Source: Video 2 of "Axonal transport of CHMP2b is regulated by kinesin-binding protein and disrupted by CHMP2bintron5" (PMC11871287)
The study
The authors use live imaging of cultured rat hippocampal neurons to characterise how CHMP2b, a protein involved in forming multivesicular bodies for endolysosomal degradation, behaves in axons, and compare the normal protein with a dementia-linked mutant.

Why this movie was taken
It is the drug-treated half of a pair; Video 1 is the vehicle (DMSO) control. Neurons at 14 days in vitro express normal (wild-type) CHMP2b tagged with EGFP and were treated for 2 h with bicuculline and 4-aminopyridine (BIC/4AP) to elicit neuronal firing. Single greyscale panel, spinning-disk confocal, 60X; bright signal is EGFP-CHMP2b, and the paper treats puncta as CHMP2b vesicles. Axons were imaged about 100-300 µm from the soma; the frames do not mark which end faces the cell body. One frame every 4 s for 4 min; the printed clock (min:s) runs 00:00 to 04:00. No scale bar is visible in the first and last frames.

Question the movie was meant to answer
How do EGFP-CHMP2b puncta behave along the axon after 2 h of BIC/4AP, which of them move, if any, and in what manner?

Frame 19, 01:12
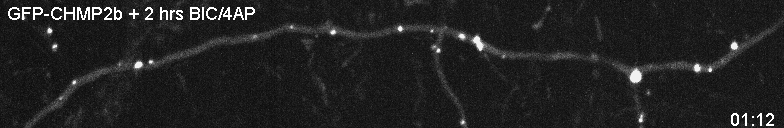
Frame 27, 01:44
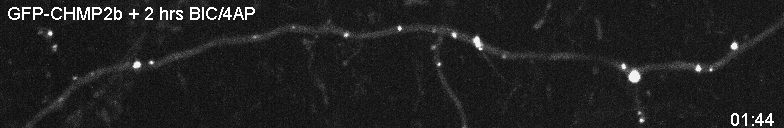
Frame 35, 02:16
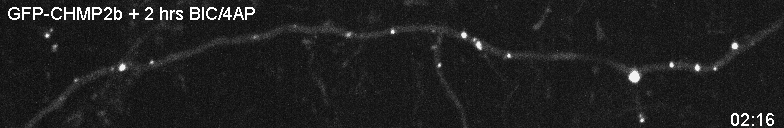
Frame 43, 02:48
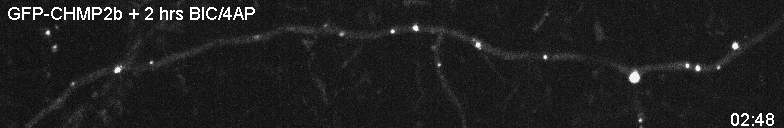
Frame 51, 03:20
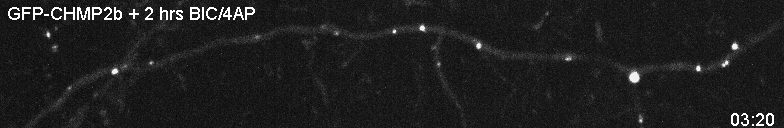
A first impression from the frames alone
Vesicles in distant parts of the axon start moving within about 16 s of each other, suggesting a shared trigger. Seen: around 02:00-02:16 the cluster releases two vesicles in opposite directions. The small vesicle stalled beside the largest body reappears beyond it and runs. The big vesicle far past the branch point speeds up after a long near-stationary period, and the faint one ahead of it reverses. The notes report these as separate events. A similar crowd of runs occurs in the first 20-30 s, with quieter stretches between. Known: bicuculline/4AP usually drives synchronised network bursts, and calcium can change motor attachment and organelle tethering. Inference: a burst of firing could release or re-engage many carriers at once, giving episodic rather than steady transport. Chance clustering among about twenty vesicles is a serious alternative. Nothing here reports firing.

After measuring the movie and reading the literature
Vesicles starting together fit chance coincidence
In one movie of one nerve fibre, 5 of 17 tracked vesicles start, restart or turn round within about 20-28 seconds, which is no more than independent stop-and-go vesicles give by chance, although a trigger acting on only a few of them could have been missed.

Two tests that the idea needs cannot be run here: a calcium or voltage record from the same axon, and the same count over many axons. What follows concerns one axon in one movie.

The first reader saw vesicles in four places begin to move around 02:00-02:16 and suggested a shared trigger such as a burst of firing. The movements are there. Two vesicles leave the cluster in opposite directions at frame 31; the one hidden by the largest body emerges at frame 33; the big left-hand vesicle hops 8 px between frames 33 and 34; the faint one ahead of it turns round at frames 31-33. Static puncta do not shift, so the stage did not jump.

Three details weaken the story. A vesicle entered the cluster from the left at frames 28-30 and one of similar brightness left on the right, so one 'release' is probably a pass-through (inference, clipped pixels). The start at the largest body is hidden. The big vesicle had been creeping since about frame 25, hops once and stops.

Of 17 tracked vesicles, 5 start in frames 29-35, against 3.1 expected from shuffled tracks (p=0.16). Allowing any window, no setting falls below p=0.22, and ten further versions give 0.79-1.00. Some results lean the other way: a window fixed after seeing the events gives p=0.03-0.07 in several settings. I do not accept these, because the window was chosen for looking busy and they depend on the hidden start or on counting two releases. The test finds 7 synchronised vesicles in 90% of trials but 5 in only 33%, so a trigger acting on a few vesicles is not excluded.

None of the three other movies opened shows synchrony, by a weak test. Two DMSO vesicles also start about 20 s apart.

Comparable cultures in bicuculline burst every 10-12.5 s (PMC12347522), predicting about 20 bursts in this movie rather than one episode. The nearest paired recording of calcium and vesicles finds modest, complex speed changes for dense-core vesicles (PMC9718525).

The source paper plots this movie's kymograph (Fig 2B) and reports that two hours of drug raises motility. Figs 2, S1 and 8 and the passages read hold no analysis of start times.

Verdict: the movements are seen; synchrony is not supported; any cause is untested. Chance overlap is about 75% likely, local contact between neighbours about 15%, a firing-linked trigger about 6%.

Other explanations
(1) Shared firing/calcium trigger, about 6%. For: BIC/4AP present; 2 h of it raises motility (28 to 54%); the borderline fixed-window p values. Against: no search-corrected clustering; in rat hippocampal culture at the same age, bicuculline-evoked bursts occur at 0.08-0.1 Hz, every 10-12.5 s (PMC12347522; other lab, no 4AP), which would give about 20 bursts in 4 min, not one episode. With 4-s frames and 16-20 s windows, locking to such bursts could not be seen either way. (2) Local contact, about 15%: the arriving vesicle (frames 28-30) may free the left-going one (cluster-box brightness falls from about 20,000 at frame 30 to 12,700 at frame 34), and the faint vesicle runs at the big one as it hops, meeting it at frame 37. One example each; contact cannot be told from crossing. (3) Stage, focus or frame artefact, under 2%: excluded by checks. (4) Light-induced start, under 2%: bleaching is smooth and steepest at the beginning, not near frame 30.

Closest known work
PMC9718525 (opened by passages), nearest: axonal calcium sensor and NPY vesicles imaged together in vivo; a modest, complex speed change around activity; it states that in vitro activity and raised calcium arrest several mobile organelles. Same: short-term link of activity to vesicle motion in one axon. Differs: dense-core vesicles, speed rather than synchronous starts. PMC9152131 (opened by passages): same lab and drugs, Hrs motility 38 to about 60% after 2 h BIC/4AP; not time-locked. PMC11871287 (source, opened by passages): same movie, population motility. PMC12347522 (opened by passages): burst rate under bicuculline, no organelles. PMC8423438 (abstract only): global calcium transients do not affect mitochondrial motility in developing cortical dendrites. Left as new: nothing established; synchronous CHMP2b starts were not found in 8 searches, but they are not demonstrated here either.

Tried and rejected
Stage jump, drift and repeated frames (rejected). Frame differences in a check were integer-wrapped and discarded. The saturation count in a check is useless because the display clips at 241. Fixed-window p of 0.03-0.07 is reported but not accepted as evidence, since the window was chosen after seeing the events. Segment-motion correlation is underpowered and given little weight. Anchored tracks were guided by eye, so start times carry about one frame of error, and occluded stretches were filled by assumption; a check varies that assumption. Video 5 (mutant plus normal protein) was not opened.

